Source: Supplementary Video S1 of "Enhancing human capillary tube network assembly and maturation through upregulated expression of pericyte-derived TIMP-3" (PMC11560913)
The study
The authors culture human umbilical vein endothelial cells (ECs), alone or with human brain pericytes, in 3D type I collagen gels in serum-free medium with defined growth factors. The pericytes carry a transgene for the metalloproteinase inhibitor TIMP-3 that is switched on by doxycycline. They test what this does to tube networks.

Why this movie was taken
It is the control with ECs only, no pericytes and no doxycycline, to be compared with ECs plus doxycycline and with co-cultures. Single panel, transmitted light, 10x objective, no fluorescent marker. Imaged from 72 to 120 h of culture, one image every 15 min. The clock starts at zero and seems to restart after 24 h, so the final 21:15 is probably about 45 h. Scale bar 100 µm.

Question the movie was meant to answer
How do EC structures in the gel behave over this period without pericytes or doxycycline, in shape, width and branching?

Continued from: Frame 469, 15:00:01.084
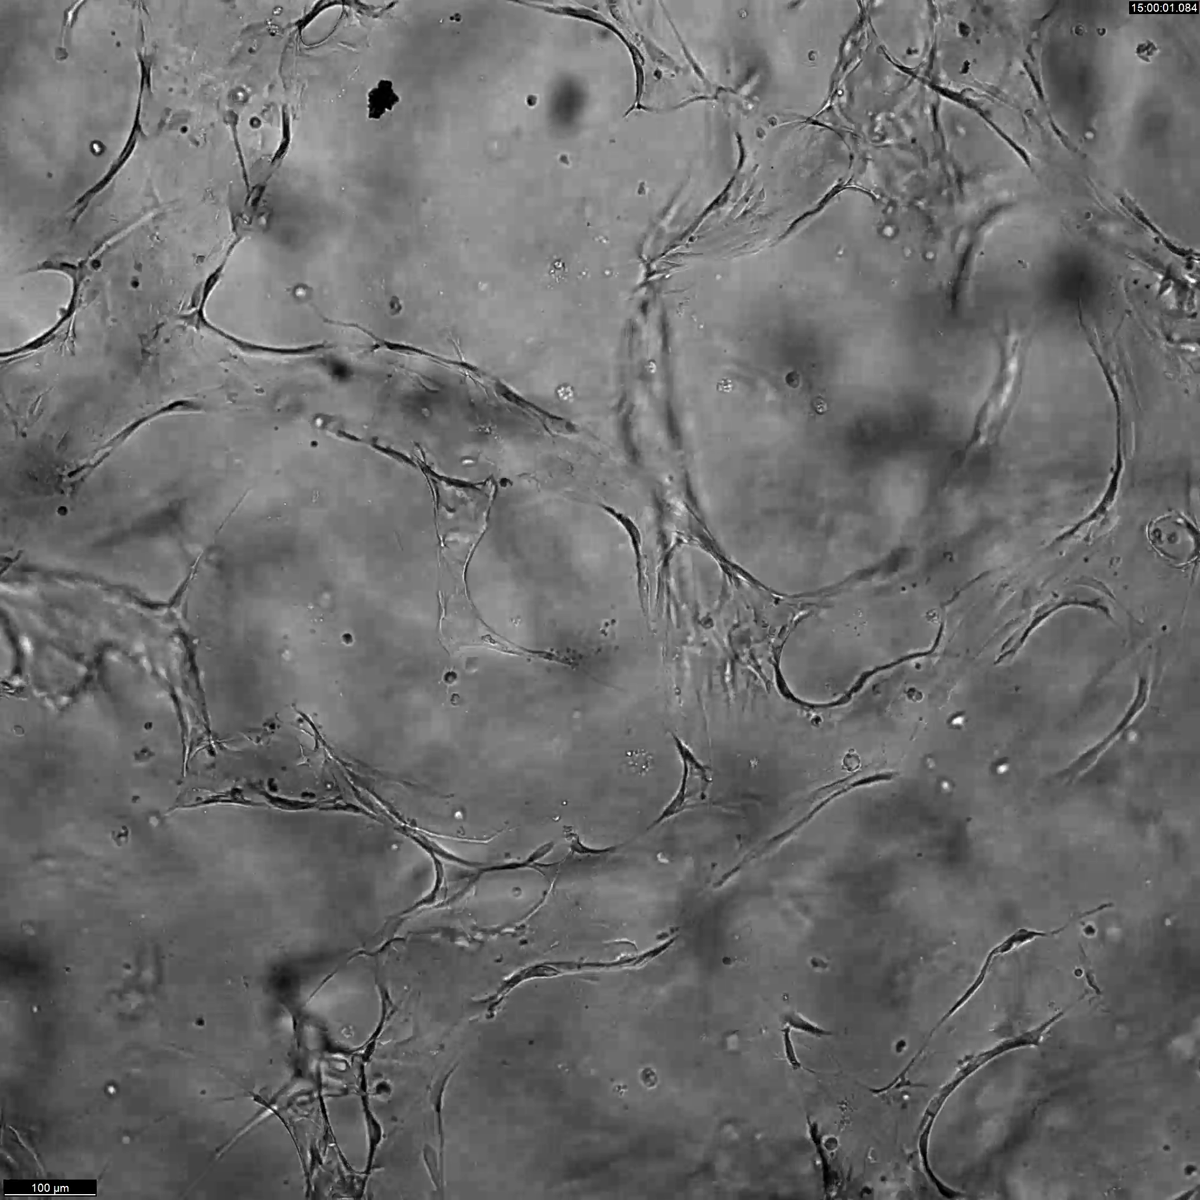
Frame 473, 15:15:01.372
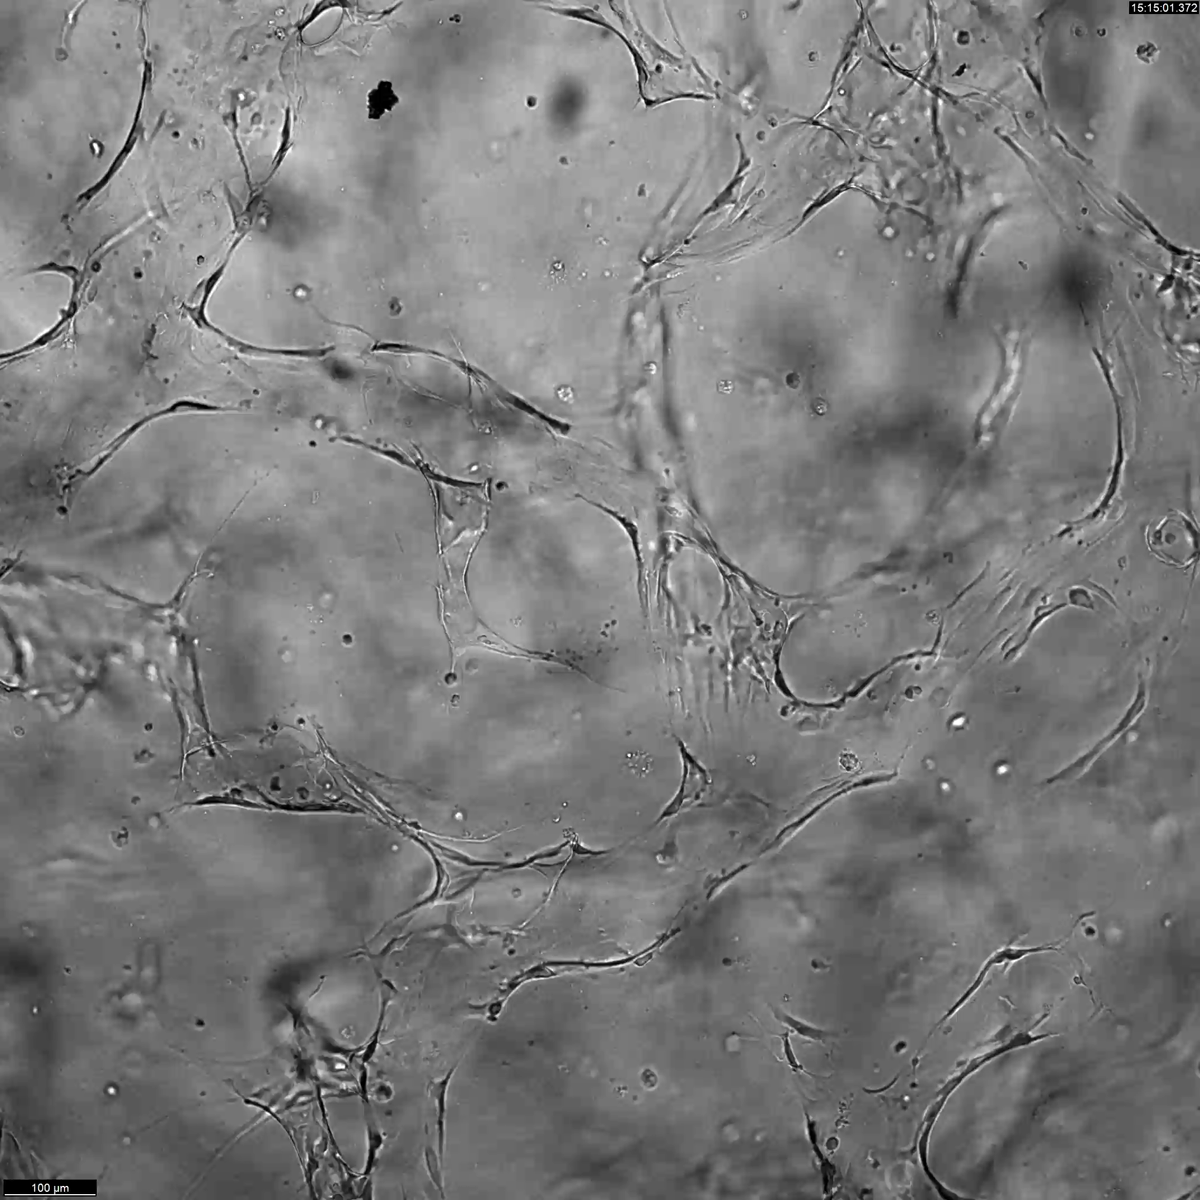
The ECs make and break contacts within a single imaging step, mostly at free tips. In the close-up, the cord left of the corridor extends its tip by about 40 µm toward the crossbar, whose own left end thins and draws back slightly, so the gap stays open. Both may be following one matrix tunnel. The upper wall becomes smoother and more continuous as a fine side process appears beneath it, although sharper focus contributes. The two-walled column pinches at mid-height and its broad foot narrows into a web with a fine lower strand. That argues against a widening lumen there and fits actomyosin tension.

At the lower centre, the wavy cord meets the slanting cord on its right, forming one smooth arc. By contrast, the lower-right cord loses its foot, leaving a fragment. The central tube's bow partly relaxes, so last interval's widening was probably not lasting lumen expansion. A small oval in the right-hand arch could be a vacuole or nucleus.

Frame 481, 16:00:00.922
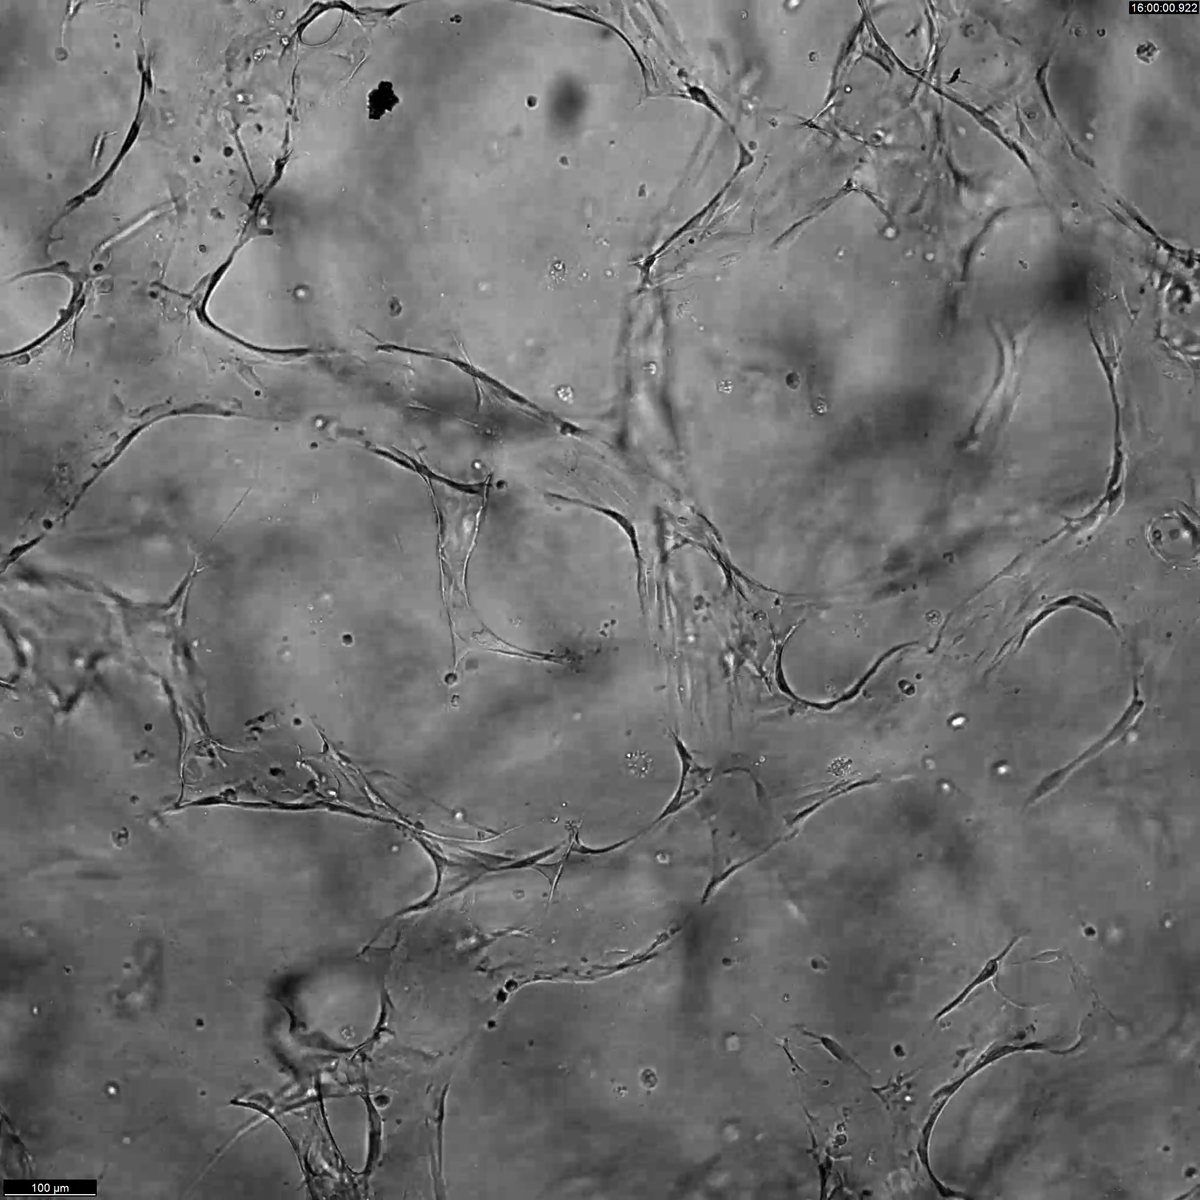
The ECs join several free ends into longer arcs, mostly late in the interval, while dropping other links. In the close-up, the cord left of the corridor extends its outer end about 80 µm toward the far left and meets cells there, forming a smooth sweep. The bend of the upper-left junction pushes a process toward the curved wall on its left; a thin contact seems present at 15:45, but the tip has drawn back by 16:00. The corridor's upper wall reaches the central tube as its other end gains a wider gap.

At the tube's upper end, one strand fuses with the long curved cord, while the strand to the upper-right junction breaks, leaving a fragment. Probably actomyosin tension smooths new joins and pulls weak ones apart. The right-hand arch hooks down onto the neighbouring cord and its oval flattens away, so it was no lasting vacuole. The lower-centre arc reported last time has already parted, whereas the triangular tip now joins the cord on its left. Calibre shows no general increase.

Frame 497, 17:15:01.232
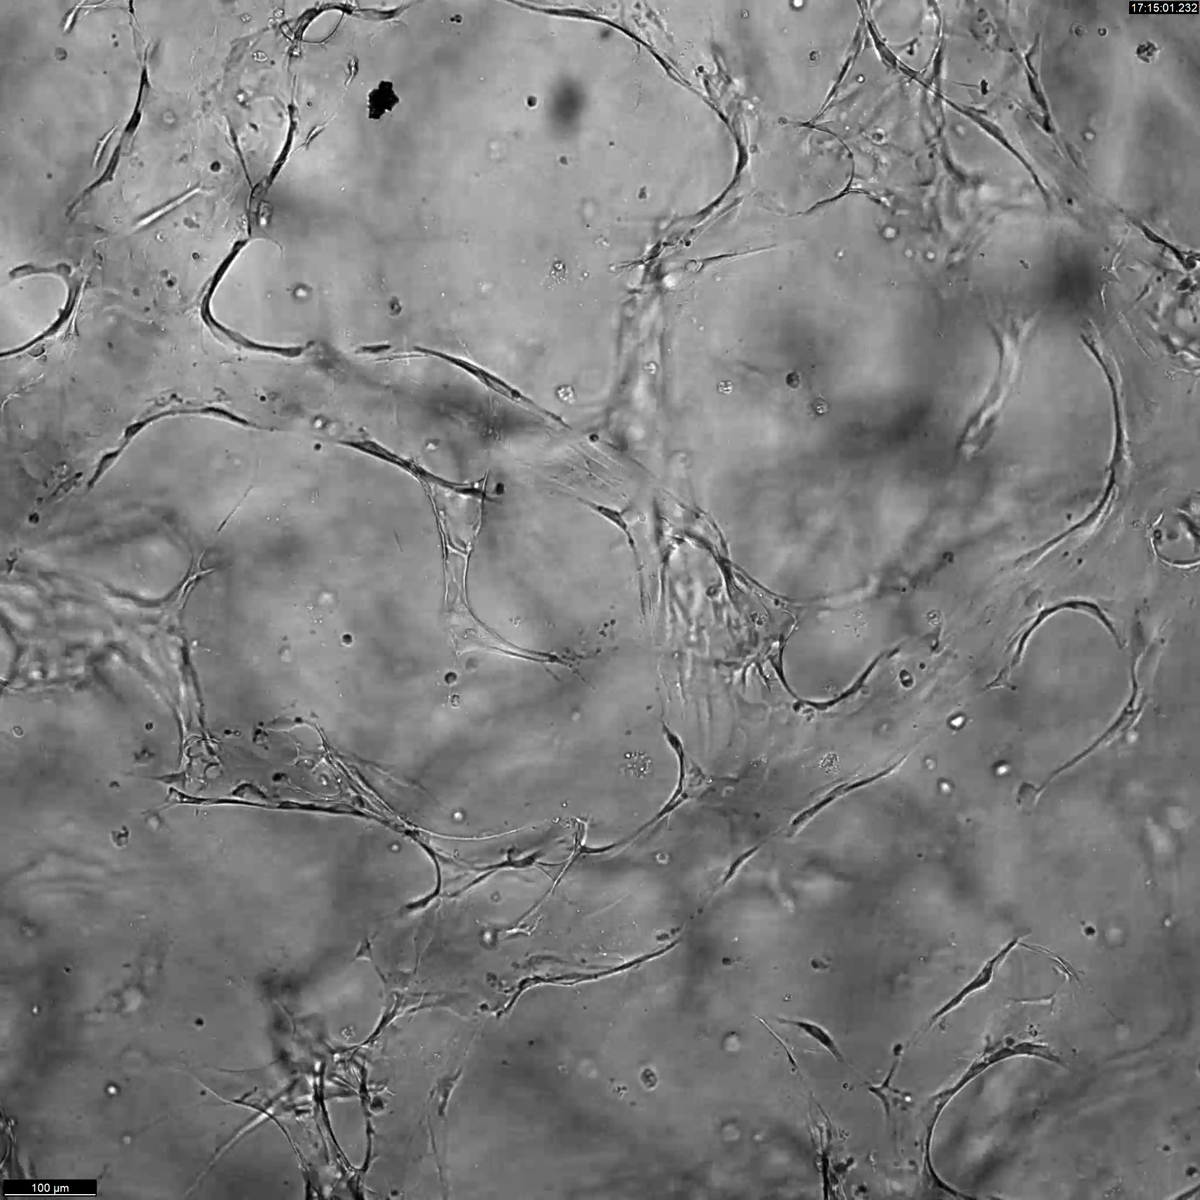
The ECs let go of several contacts made in the last interval, so new junctions again look poorly secured. The cord left of the corridor pulls its outer end back from the far left by roughly 120 µm, undoing its sweep, and the right-hand arch parts from the cord it had hooked onto. The process toward the left curved wall is also gone. Probably actomyosin tension breaks adhesions before junctions and matrix mature. By contrast, the corridor's upper wall nearly closes its gap with the upper-left junction.

In the close-up, the braided cord opens a clear oval by 16:30, then fills with granular strands, arguing once more against a stable lumen. The edge to its left shortens late by about 50 µm, and the two-walled column gains a web across its upper part. The slanting cord below breaks early, then its tips draw close again. Beneath the lower arc, a hanging process lengthens toward the wavy cord. Calibre shows no general increase.

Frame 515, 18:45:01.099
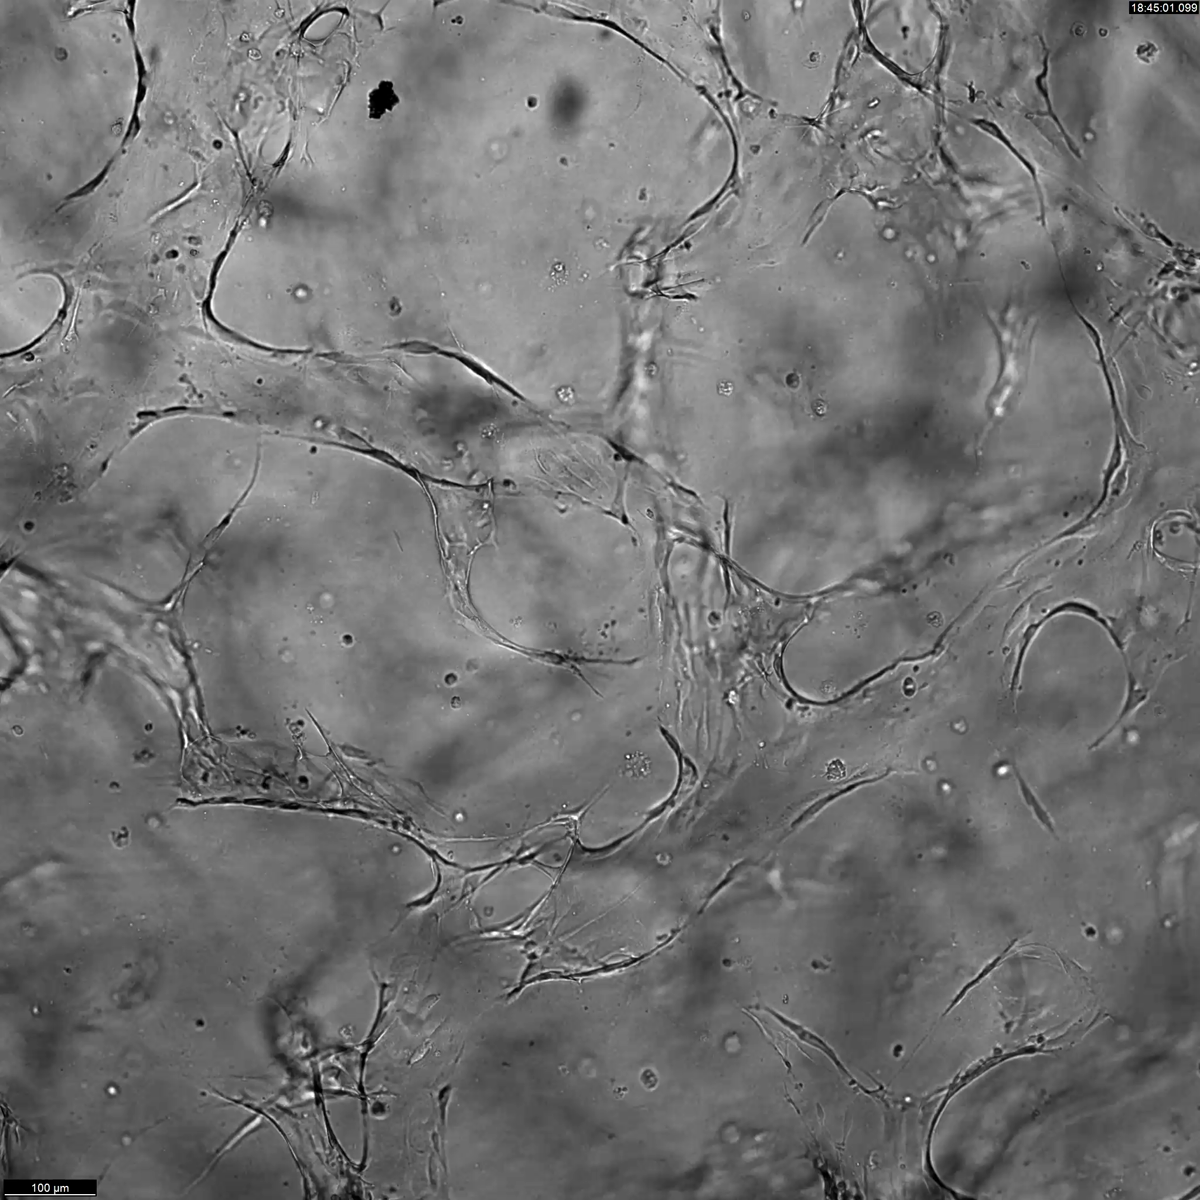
The ECs close several gaps in their long routes, with a slender cell acting as a new bridge. In the close-up, a thread already rising from the lower-left cells reaches the cord left of the corridor by about 18:00, and the swelling along it then becomes a continuous tapered strand. Probably a fine process attaches first and cytoplasm follows, as in migration along collagen or an old matrix tunnel. The corridor's upper wall first widens its gap with the upper-left junction, then joins it by 18:30. The cord below likewise opens and re-seals, but its outer end reaches toward the far left and withdraws again.

At right, the far-right cord gains a thin link to the upper-right junction and joins the arc below the braided cord, making one long curve. The right-hand arch shortens, and a separate spindle now lies below it. The central tube loses its strand toward the upper right. More links therefore form than fail here, but calibre shows no general increase.

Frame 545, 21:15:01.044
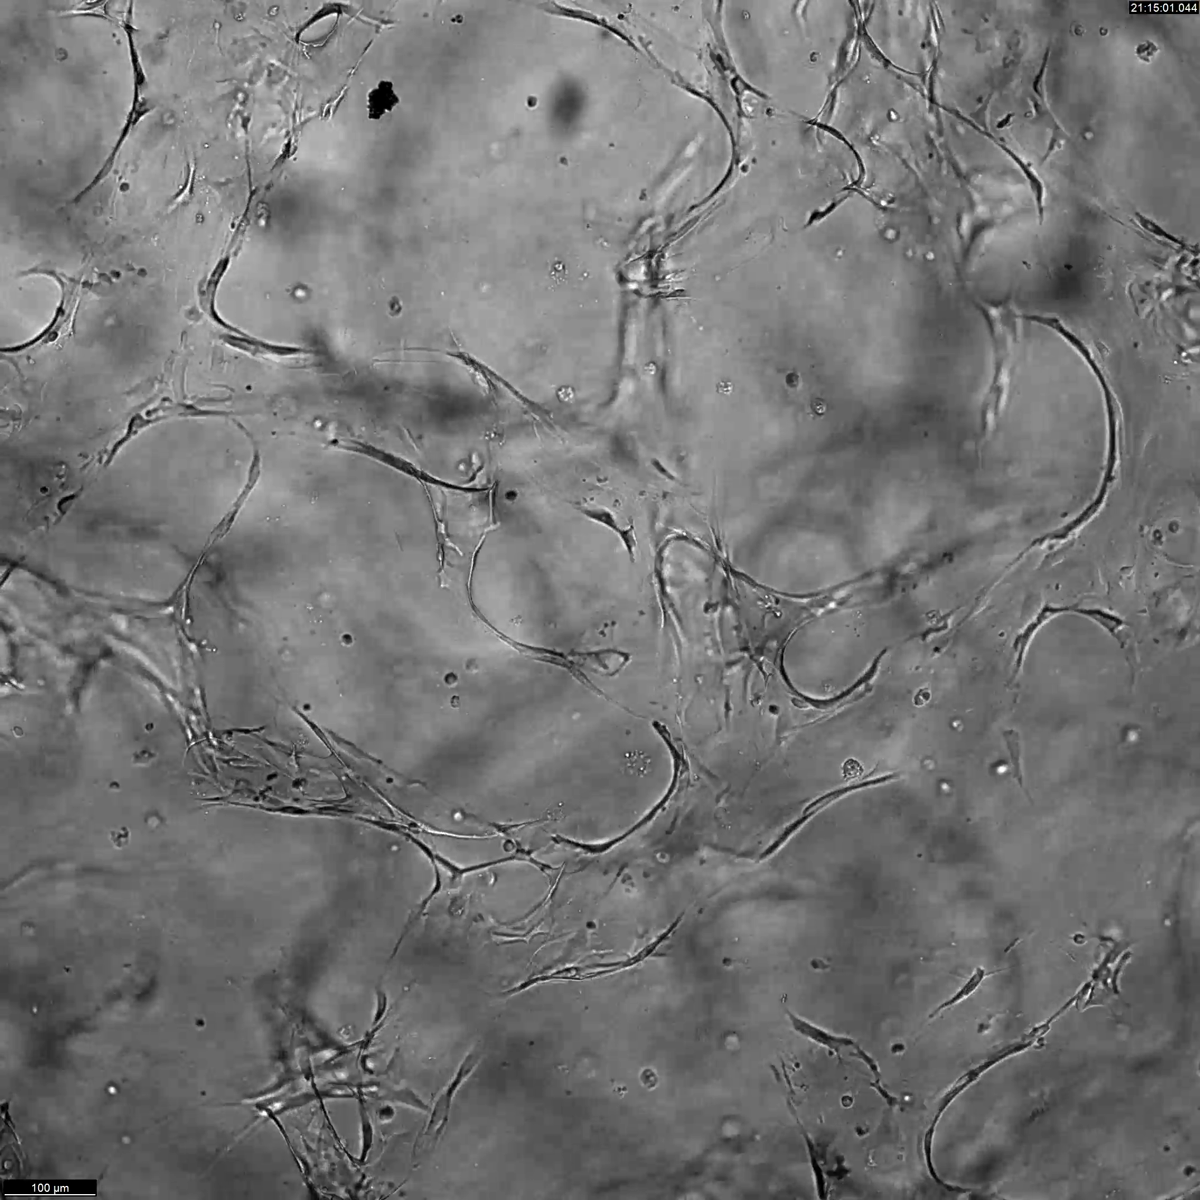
The ECs lose most of the long routes they had just closed, so last interval's surplus of new links was temporary. In the close-up, the corridor's upper wall thins and parts, leaving fine threads, probably retraction fibres. The cord below also breaks, but its left half and the bridging cell curve into one smooth arch, which loosens and re-forms by 21:15. Its outer end reaches the far left again, then fragments. The two-walled column loses its left strand's lower attachment late while its right wall persists, so it behaves as separate cords, not a tube.

At right, the far-right cord drops its upper and lower links but arches onto a neighbouring spindle. The slanting cord and lower-right V break, while a thin thread descends from the lower-left arc.

Over about 45 h, these pericyte-free ECs remain motile and re-route their slender links, probably under actomyosin tension along reusable matrix tunnels, while their broad trunks slowly open. Facing walls now stand about 100-110 µm apart in the right-hand tube (about 25 at the start), 150 µm at the upper-left junction (about 35) and 140 µm across the right part of the corridor (about 85). Published work likewise describes EC-only tubes becoming wider and shorter [PMC9441561]. Sealed, lasting lumens are not proven. Whether pericytes or TIMP-3 would steady them needs the sister movies.

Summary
Human ECs alone in collagen I start the movie (first-clock 00:00) as a branched network and keep rebuilding it for about 45 h. In related work, MT1-MMP cuts collagen around EC lumens, leaving tunnels that cells can reuse [PMC9441561]. Here, ECs extend processes, join, then break and shorten, probably under actomyosin tension.

Early on, a slender cord that had reached the blunt tube near the dark particle lets go by 05:00, whereas a bridge from the same tube to the junction below holds. By 11:00 ECs line a corridor at upper left, then break it and repair one side between 14:45 and 15:15. From 15:15 to about 20:15 the upright cord shortens by roughly 170 µm. Its trailing fibre detaches around 22:00, and after 22:45 the cord shortens and widens (restarted 00:30). It narrows as it re-extends (02:30) and splits by about 05:00. Joins outnumber losses at 18:45, but many fail by 21:15.

Beneath this turnover runs a slower trend. The EC walls facing each other across the broad trunks move apart almost steadily, while fine branches turn over and long, smooth arcs become prominent.

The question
Largely. Without pericytes or doxycycline, EC structures stay motile, their slender branches form and fail repeatedly, and their broad trunks widen. Between first-clock 00:00 and restarted 21:15, facing walls separate from about 25 to 100–110 µm in the right-hand tube, from about 35 to 150 µm at the upper-left junction, and from about 85 to 140 µm across the right part of the corridor, while landmarks in the gel stay fixed. This fits reports that EC-only tubes become wider and shorter with time [PMC9441561]. Many slender cords stay narrow or shorten. Round bodies between the upper-left walls rarely keep their place for 15 min (about one in ten), whereas those in two areas of open gel nearly always do (over 90%). That favours a gel-free space, although crawling cells could add to the motion. It could be a lumen or an empty tunnel, so sealed lumens remain unproven. The effects of pericytes and TIMP-3 require the sister movies.

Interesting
1. ECs leave and re-enter the same corridor (11:00, 14:45, 15:15; restarted 15:00), and its walls stand farther apart on return. Matrix tunnels could act as lasting guides even when cells retract. Moderate confidence. Test: image collagen by reflection alongside labelled ECs, and inhibit MT1-MMP before or after the path forms. Once tunnels exist, ECs are reported to remodel in them without MT1-MMP [PMC9441561].

2. New contacts often fail within an hour or so, while some smooth arcs last for hours. Junction or basement-membrane maturation may decide which survive. The turnover is clear; the cause is a guess. Test: live VE-cadherin and actin reporters, laser cuts to measure recoil, myosin inhibition, and staining for laminin and collagen IV.

3. A round, sharply rimmed structure at far right is present from the start and grows from about 25 µm across to about 50 µm (restarted 09:15) and 60 µm (17:15), before its rim fades by 21:15. Its growth alongside the trunks would suit a tube seen end-on, though a cyst or a swollen, dying cell remains possible. Low confidence. Test: confocal stacks with membrane, nuclear and death markers, plus dye injection into connected tubes.

